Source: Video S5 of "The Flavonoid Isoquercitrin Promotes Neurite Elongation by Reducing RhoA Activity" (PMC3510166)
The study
The authors culture NG108-15 cells, a mouse neuroblastoma/rat glioma hybrid line, with the plant flavonoid isoquercitrin, alone or with drugs acting on the RhoA/Rho kinase (ROCK) pathway. They follow cell shape, neurites (thin processes from the cell body) and proliferation.

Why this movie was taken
It is the combined-treatment condition, 40 µM isoquercitrin plus 10 µM of the Rho kinase inhibitor Y-27632, in a set that also includes control cells and each compound alone. Cells were seeded on a laminin-coated surface in medium with 10% serum; the methods say compounds were added one hour after seeding. It is a single-field, greyscale transmitted-light movie from a Cell-IQ live imaging system, with no fluorescent marker. The caption says imaging began one hour after seeding and ran for 48 h; the printed clock runs from 0 h to about 48 h 30 min. No scale bar is visible in the frames supplied.

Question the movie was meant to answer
What happens to the shape, processes and number of cells over two days with both compounds present?

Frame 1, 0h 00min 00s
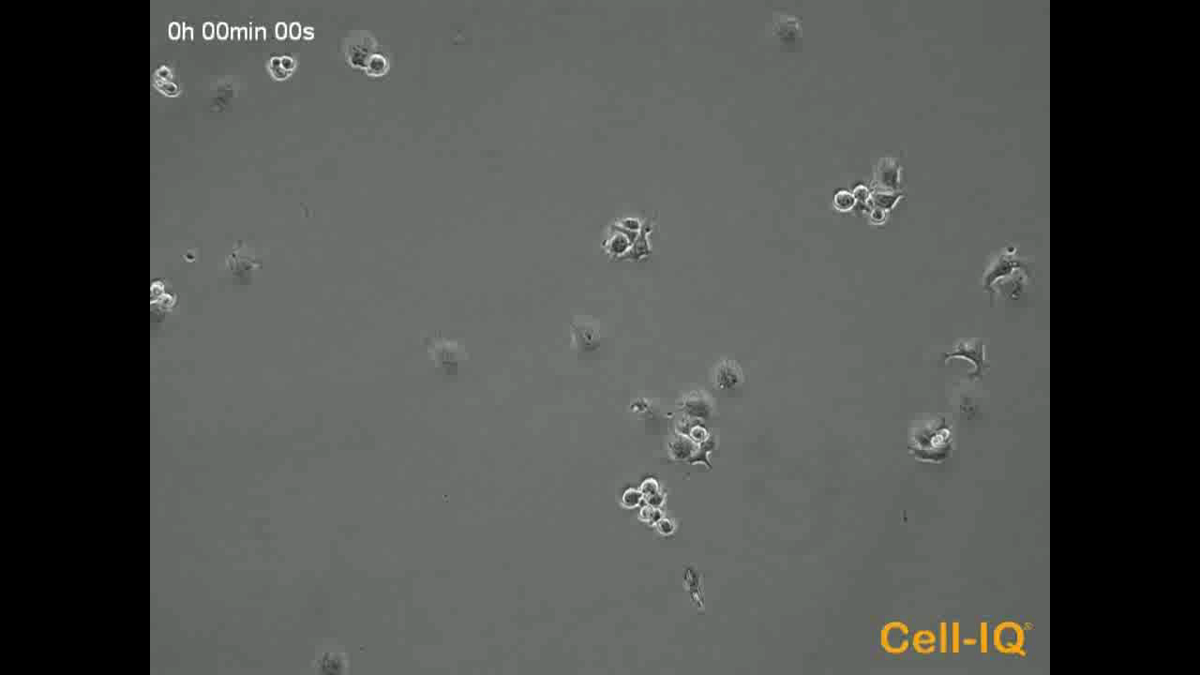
These NG108-15 cells are in early attachment: they have landed on laminin, but most have not yet built neurites. Integrins gripping laminin normally promote actin-driven spreading, and microtubules can then extend into stable processes. RhoA opposes this through ROCK, which keeps myosin II active and, through LIM kinase and cofilin, stabilises actin filaments, so the cortex pulls inward and neurites tend to retract. Y-27632 blocks ROCK and should release that brake. In other neuronal lines this alone commonly promotes outgrowth, so the experiment asks what shape, processes and proliferation look like when isoquercitrin is also present, in serum that supplies Rho-activating lipids and growth factors.

The population is sparse and at mixed stages of adhesion. Round, refractile cells sit in small clumps, still thick and weakly spread, while others, single or at clump edges, have flattened into faint, thin sheets with granular centres. A few carry short points or curved, drawn-in edges, and one isolated cell is already elongated, but no long neurites are evident. Because the compounds were added at about this time, the early spreading probably reflects laminin adhesion more than the drugs. Clumps may be incompletely separated at seeding, so they say nothing yet about division.

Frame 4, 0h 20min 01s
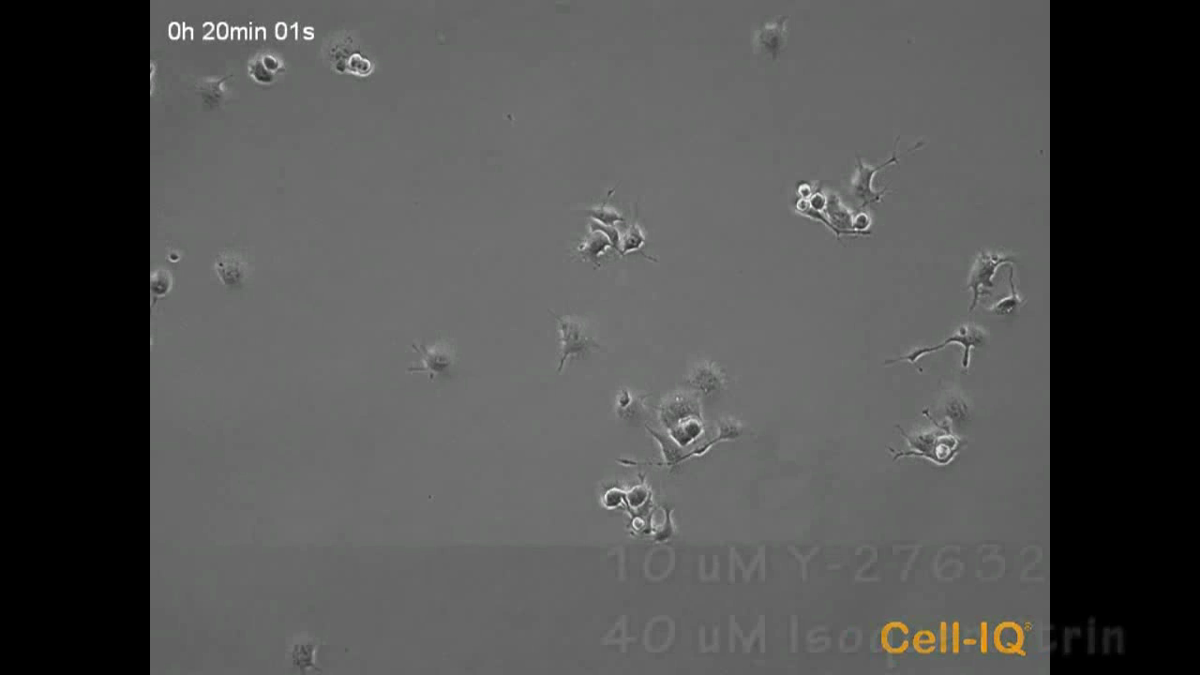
The cells are breaking symmetry, turning rounded or disc-like outlines into thin processes within minutes. By about 10 min, a cell beneath the large central clump has long, thin arms in opposite directions, and the cell with the drawn-in edge near the right side has begun a process that is longer and branched by 20 min. Tips now lie well beyond the original outlines, so this is true extension, not just tails left by shrinking sheets.

The speed favours remodelling of existing cytoskeleton over new gene expression. Weaker ROCK–myosin tension probably lets protrusions advance and microtubules enter them, as ROCK inhibitors do within minutes in other cells. This field cannot separate that from laminin-driven spreading or isoquercitrin.

Adhesion seems to set the pace: flattened cells respond first, while many refractile clump cells stay round. The isolated elongated "cell" noted earlier is gone by 10 min, so it was probably loosely attached or debris. No division is evident.

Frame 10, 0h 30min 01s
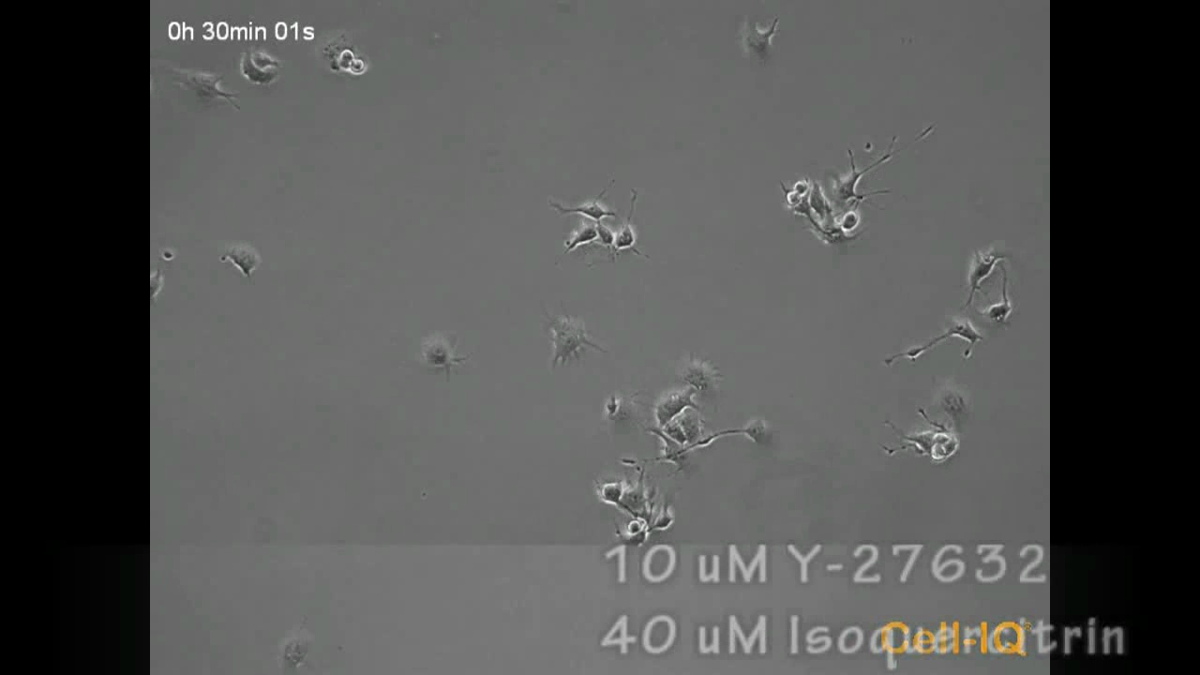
The clump cells are now joining the response. In the large central clump and the one just below it, cells that were thick and refractile have flattened, and the lower group has sprouted thin processes. This supports adhesion setting the pace: lagging cells had probably not yet gripped enough laminin.

Among the leaders, the long arm beneath the central clump has lengthened. Its broad, granular end has moved outward and left a thin shaft behind, while the opposite tip barely advanced. That end may be a large growth cone, though a cell body migrating away would also stretch such a link. The branched cell at upper right has extended its main process and added side arms.

Outgrowth is not yet stable. A lone cell left of centre has lost its earlier spikes and put out new ones on the opposite side, while its neighbour bristles all round. Weak contractility probably permits several competing protrusions before microtubules consolidate some. No division is evident, and the two compounds' contributions remain inseparable.

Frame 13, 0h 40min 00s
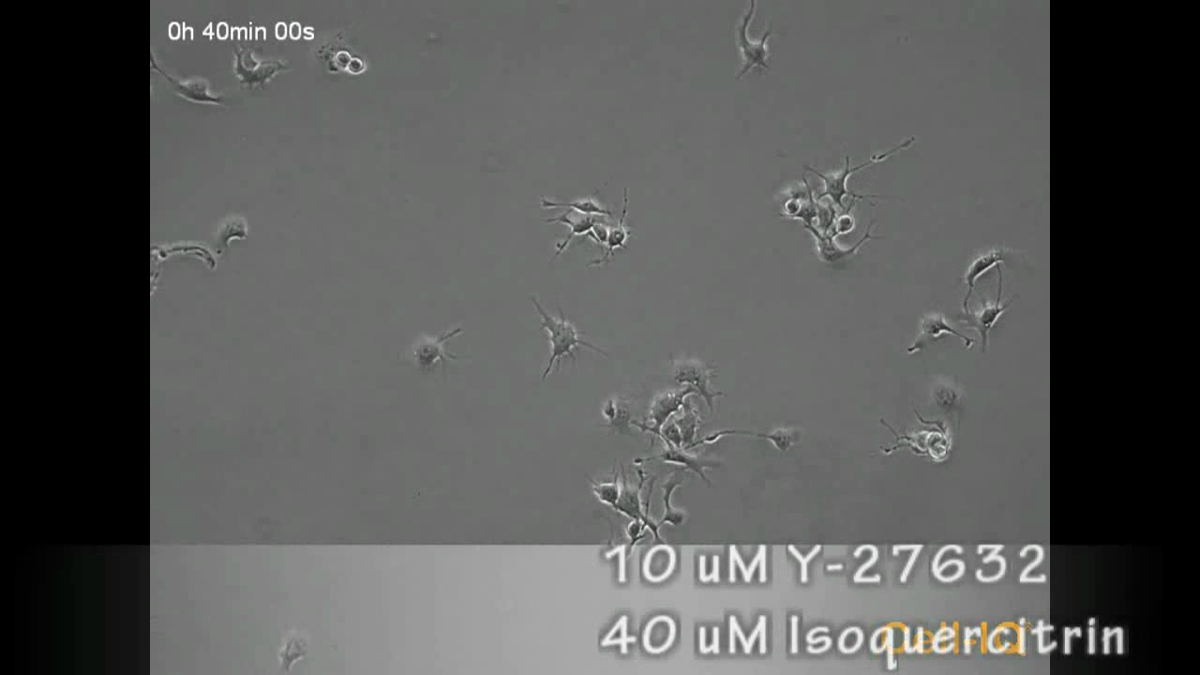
The cells are now sorting their protrusions, keeping and lengthening a few while others withdraw. The lone cell that bristled all round has narrowed to an angular body with a few longer arms. Microtubules have probably entered some protrusions, and the rest lost support.

Gains are still reversible. On the right side, the cell with the long leading process has pulled its tip back while its body shifted toward it, leaving a process behind. This is closer to migration than to steady neurite growth, and suggests that enough contractile or microtubule-motor force remains to move a cell body. The main process of the upper-right cluster has also shortened slightly. Beneath the central clump, the broad granular end has moved farther out as the opposite tip drew back.

Clump cells keep joining in: one in the lower group has sent up a curved arm, and one at the base of the upper-right cluster has spread a new process. A few remain round, including the pair at upper left. No division is evident.

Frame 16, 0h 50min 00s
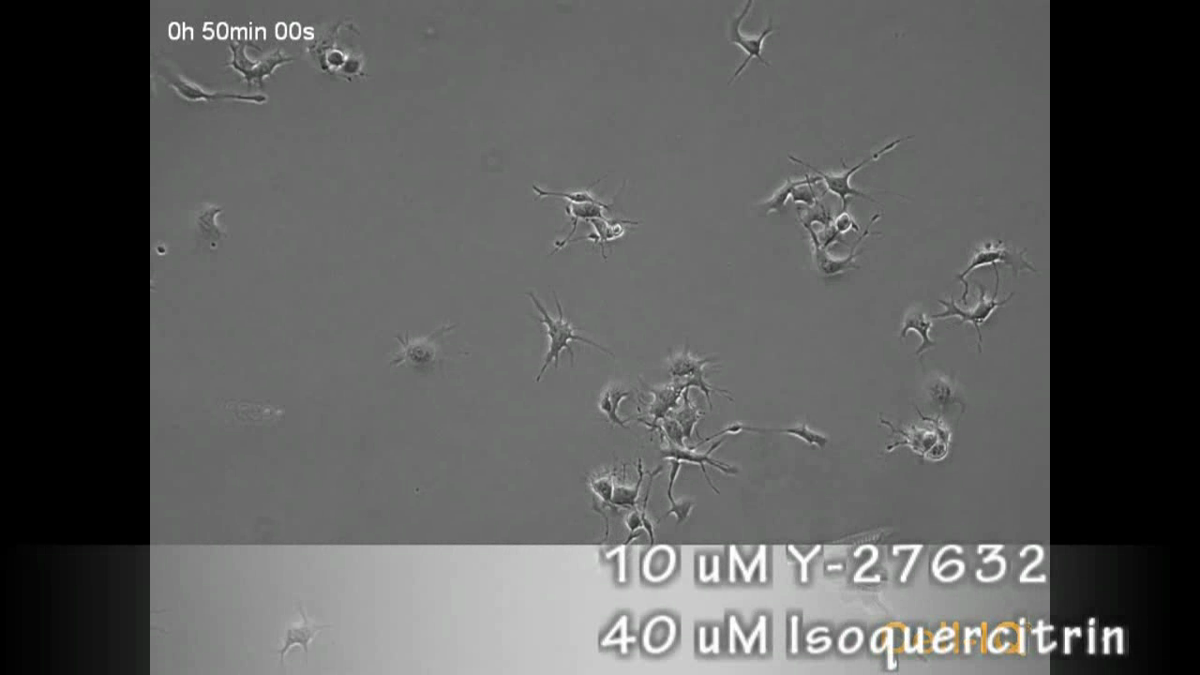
Spreading has now reached some of the last round cells, while the early responders keep remodelling. One refractile cell of the upper-right cluster has flattened and put out processes, and the upper-left pair is darkening and fraying at its edges as it grips the laminin. Another cell in the cluster is still round.

Polarity remains changeable. The elongated cell at upper left has sent out a straight, club-tipped process within ten minutes as its opposite tail shortened. On the right side, the cell that had moved toward its tip has lost most of its long arms. The lone cell left of centre has again swapped a few arms for fine spikes all round, whereas its angular neighbour has kept its arms. Low ROCK activity probably makes protrusion easy without itself choosing an axis.

The granular end east of the central clump is now spindle-shaped and still moving outward on its thin link, which favours a migrating cell over a growth cone. No division is evident.

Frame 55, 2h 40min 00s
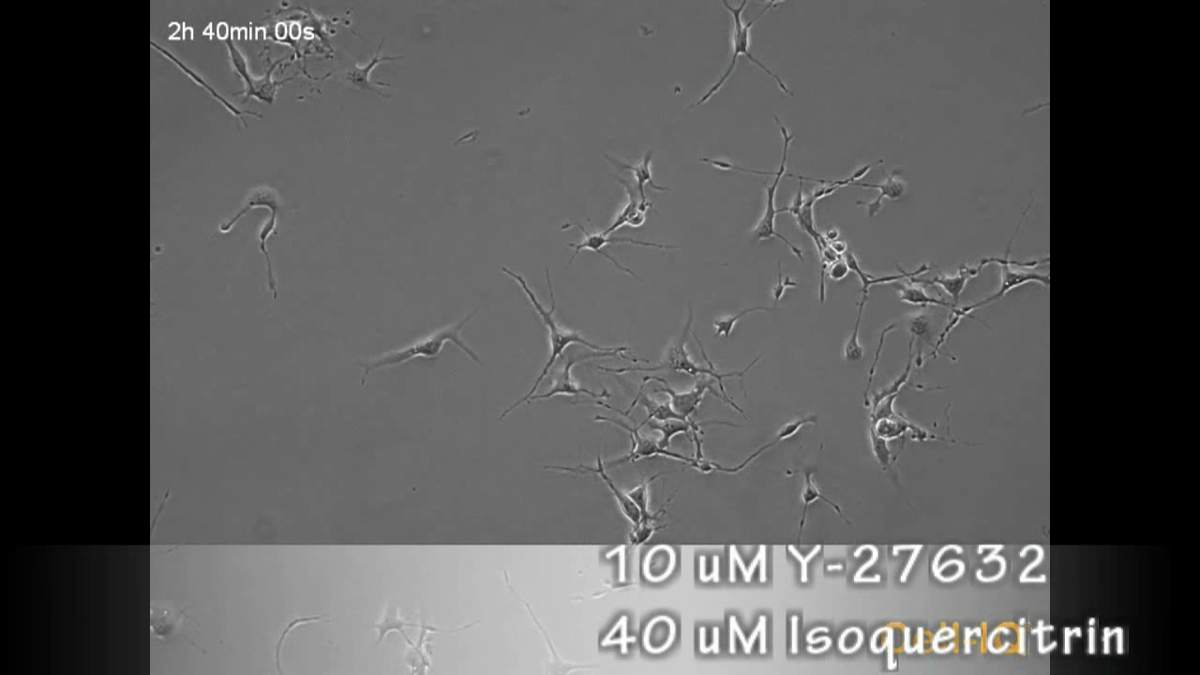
The cells have moved from unstable spikes to long, slender processes, and the clumps are loosening as cells crawl out of them. Low ROCK–myosin tension probably weakens both process retraction and cortical pulling, letting microtubules consolidate the surviving arms. The lone spiky cell left of centre polarised by about 1h 50min, first to one side, and now has processes at both ends. Its angular neighbour has lengthened the arms it kept, and the compact cell at far left has grown two long, curved processes.

The spindle cell east of the central clump was separate by 1h 30min, then apparently lost its trailing process and became the three-armed cell below, confirming migration. The spindle now there is a second emigrant still on a long link. The upper-right cluster has opened into a chain reaching the right-hand cells.

Rho kinase inhibition has not made every cell flat: several small, refractile spheres now sit in that chain. They could be poorly attached, dividing or dying cells. Fragments at upper left may be cell breakup or shed processes. No division is clear.

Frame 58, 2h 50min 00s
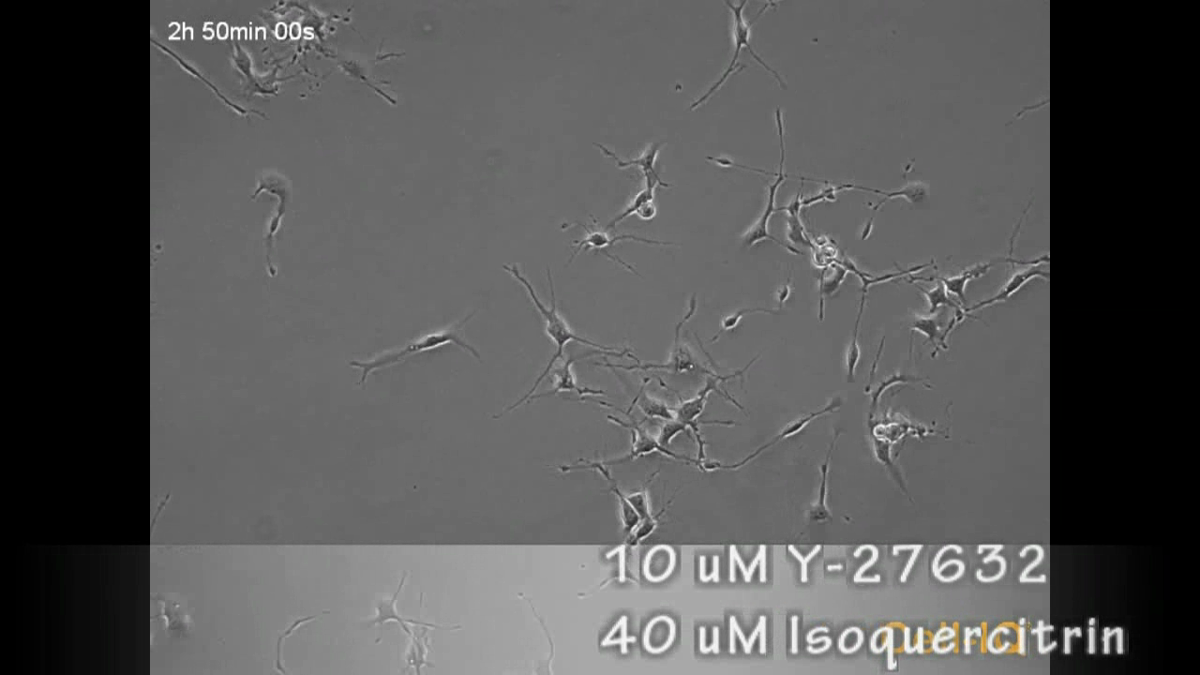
The cells are still remodelling whole arms within ten minutes, so the long processes are not yet committed neurites. The far-left cell has withdrawn most of one of its two curved arms, and the three-armed cell below the central clump now has one long process on the side away from its body. My last note therefore overstated consolidation. With ROCK inhibited, the remaining actomyosin or microtubule motors can probably still retract an arm that has lost its grip.

Losses are matched by gains. A cell at the top of the central clump has extended a club-tipped arm, the multi-armed upper-left cell has drawn out along one axis, and the second emigrant's leading end has advanced while its link persists. The lone cell left of centre mostly keeps its arms, lengthening its forked end slightly.

Bright spheres persist in the upper-right chain, now packed tighter, and the bright cell in the group below looks lobed, possibly blebbing. No division is clear.

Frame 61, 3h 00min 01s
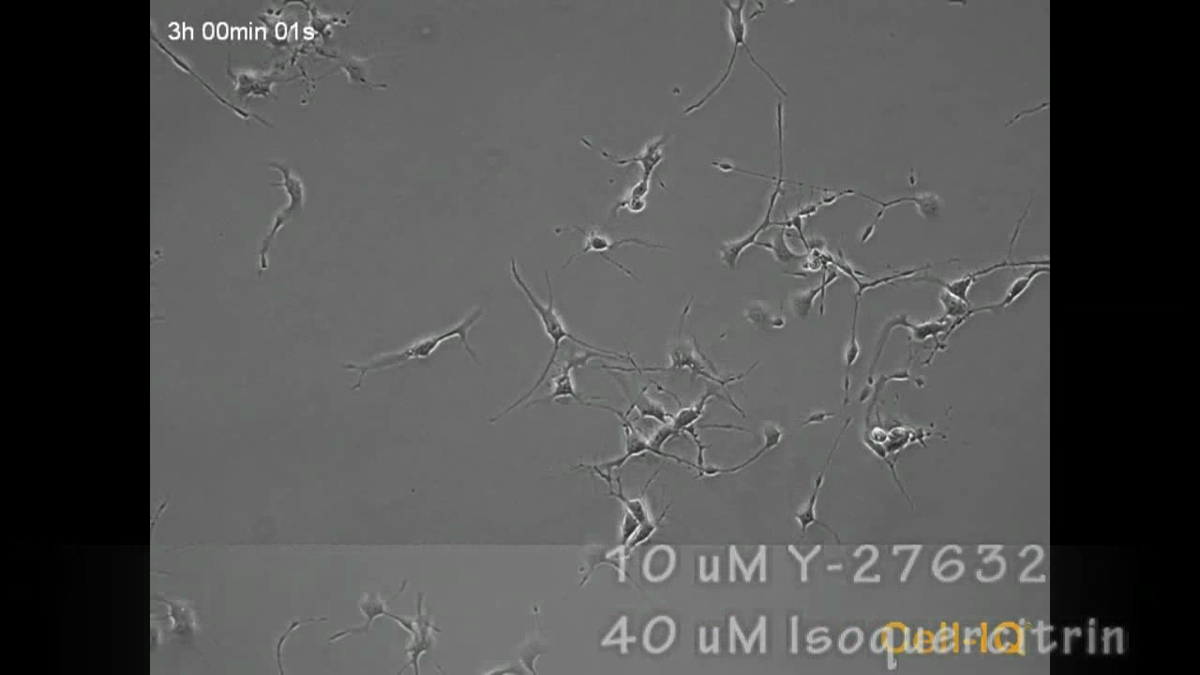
The cells are still trading one arm for another, and partial ROCK block plainly does not prevent fast retraction. The second emigrant from the central clump has reversed: its body has drawn back toward the clump and become compact on a shorter, curved link. A small fragment now lies near its old leading path, so the front may have torn away or lost its grip, leaving the link's tension unopposed. The upper-left cell that had just drawn out along one axis has shortened again.

Elsewhere adhesion is gaining. The three-armed cell below has lengthened its long process and sharpened its body, a cell beside the upper-right chain has spread a fan, and fewer spheres remain bright there. That suggests some were late attachers, though cells may simply have shifted. The small two-bodied structure between that chain and the central clump is gone, replaced by a flat sheet, probably after its connecting process collapsed.

The bright lobed cell at right now shows two rounded profiles; division, blebbing or two touching cells all fit.

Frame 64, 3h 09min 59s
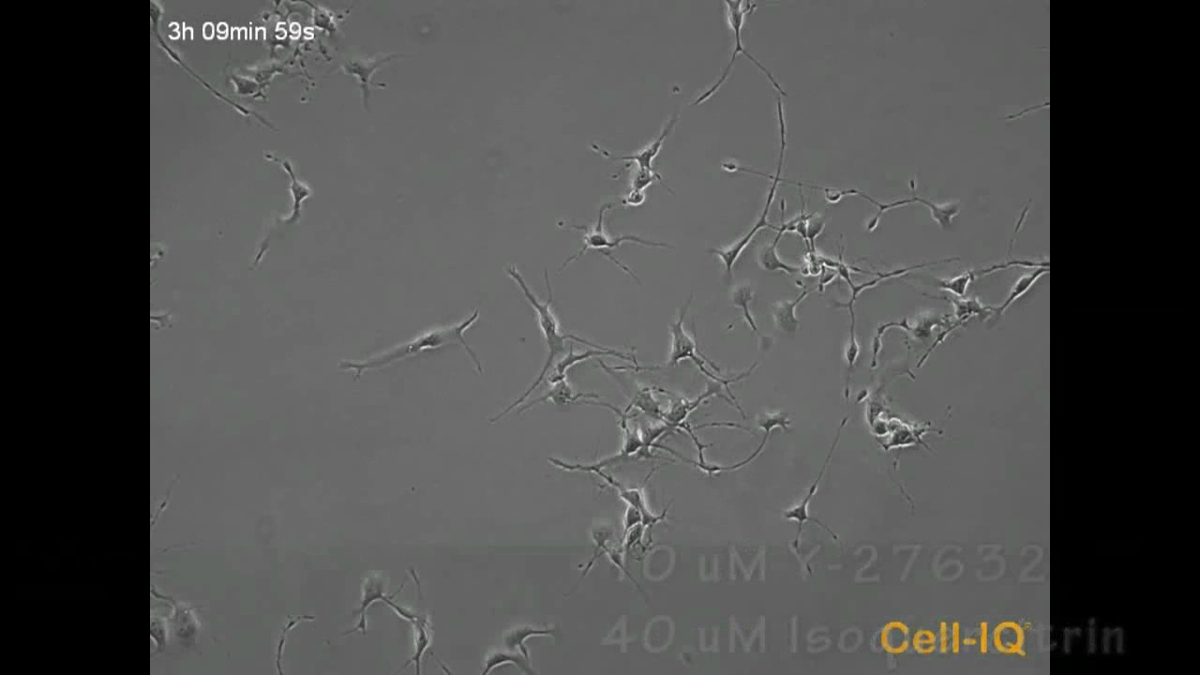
The cells are turning some processes into routes for their own bodies, so part of this "outgrowth" is still migration. At the top of the central clump, the cell that had sent up a club-tipped arm has shifted its body into the arm's base and become triangular. A remaining contractile force or microtubule motors probably pull the body forward once an arm grips.

The second emigrant has recovered its grip, its compact body re-spreading a spiky fan while its link holds. The fragment ahead of it has gone, either lost or reclaimed, so my torn-front explanation is unproven. The flat sheet between this clump and the upper-right chain has polarised into a fan with a tail, and the three-armed cell below has lengthened an arm.

The hooked arms between the chain and the bright group at right have shortened or vanished. That group is now less refractile and more elongated, consistent with flattening after late attachment, though re-spreading after division is not excluded.

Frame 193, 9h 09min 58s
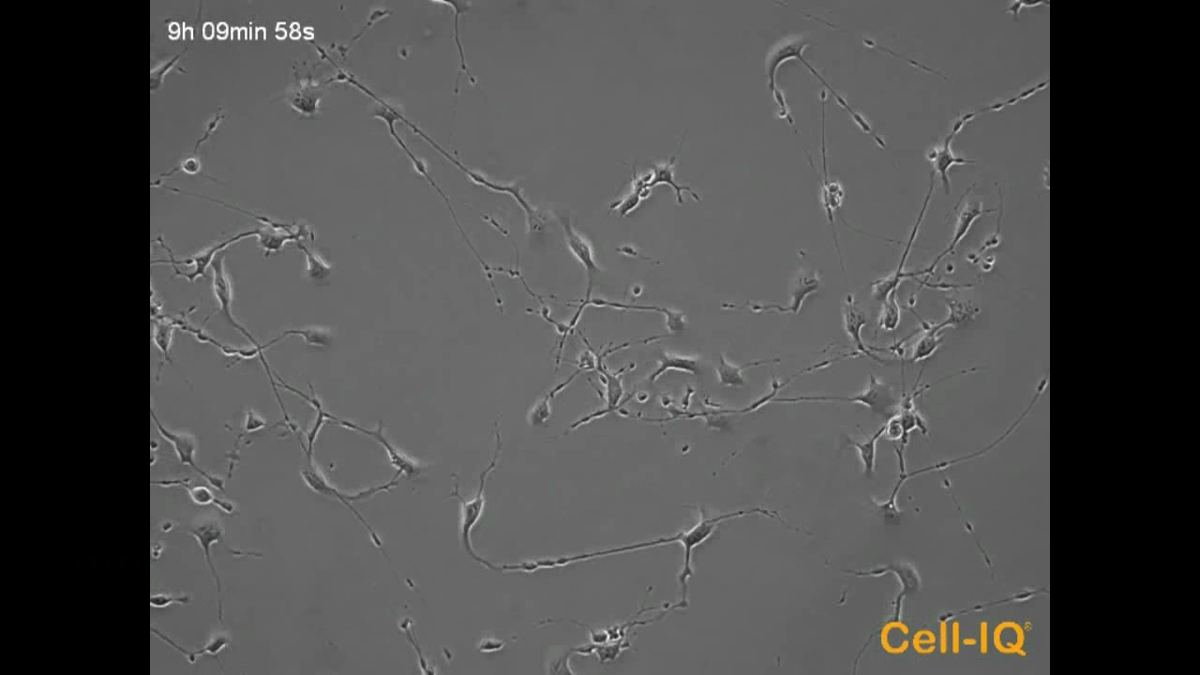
The cells have dispersed and some have divided. The central clump has opened into a loose network of spread bodies joined by long, thin processes, and much of this length comes from bodies moving apart rather than from tips growing out. In the pair below the central group, both bodies moved away from each other between about 8 h and 9 h, more than doubling the beaded link between them. ROCK–myosin contraction normally pulls in the tail; in monocytes crawling on a flat surface, Y-27632 leaves elongated trailing ends (PMC4848558). That probably applies here too.

Division proceeds under both compounds. A cell near the centre rounds by about 5h10, becomes two equal touching spheres at 5h50, and two spread cells occupy its place by 6h10. Above left of centre, another is a sphere from about 6h20 to 7h20, its thin beaded processes still attached, then cleaves at 7h30, and its daughters spread apart by 7h50. A sphere at the right edge probably divides at about 6 h. Mitotic rounding and cleavage therefore still work, so enough actomyosin force probably remains for a furrow.

Isolated beaded strands lie between cells, as if overstretched tails broke off. The beads could be organelles and cytoplasm, membrane drawn up by tension, or early degeneration. Cells fill the formerly sparse left side apparently by migration, so crowding there need not mean proliferation.

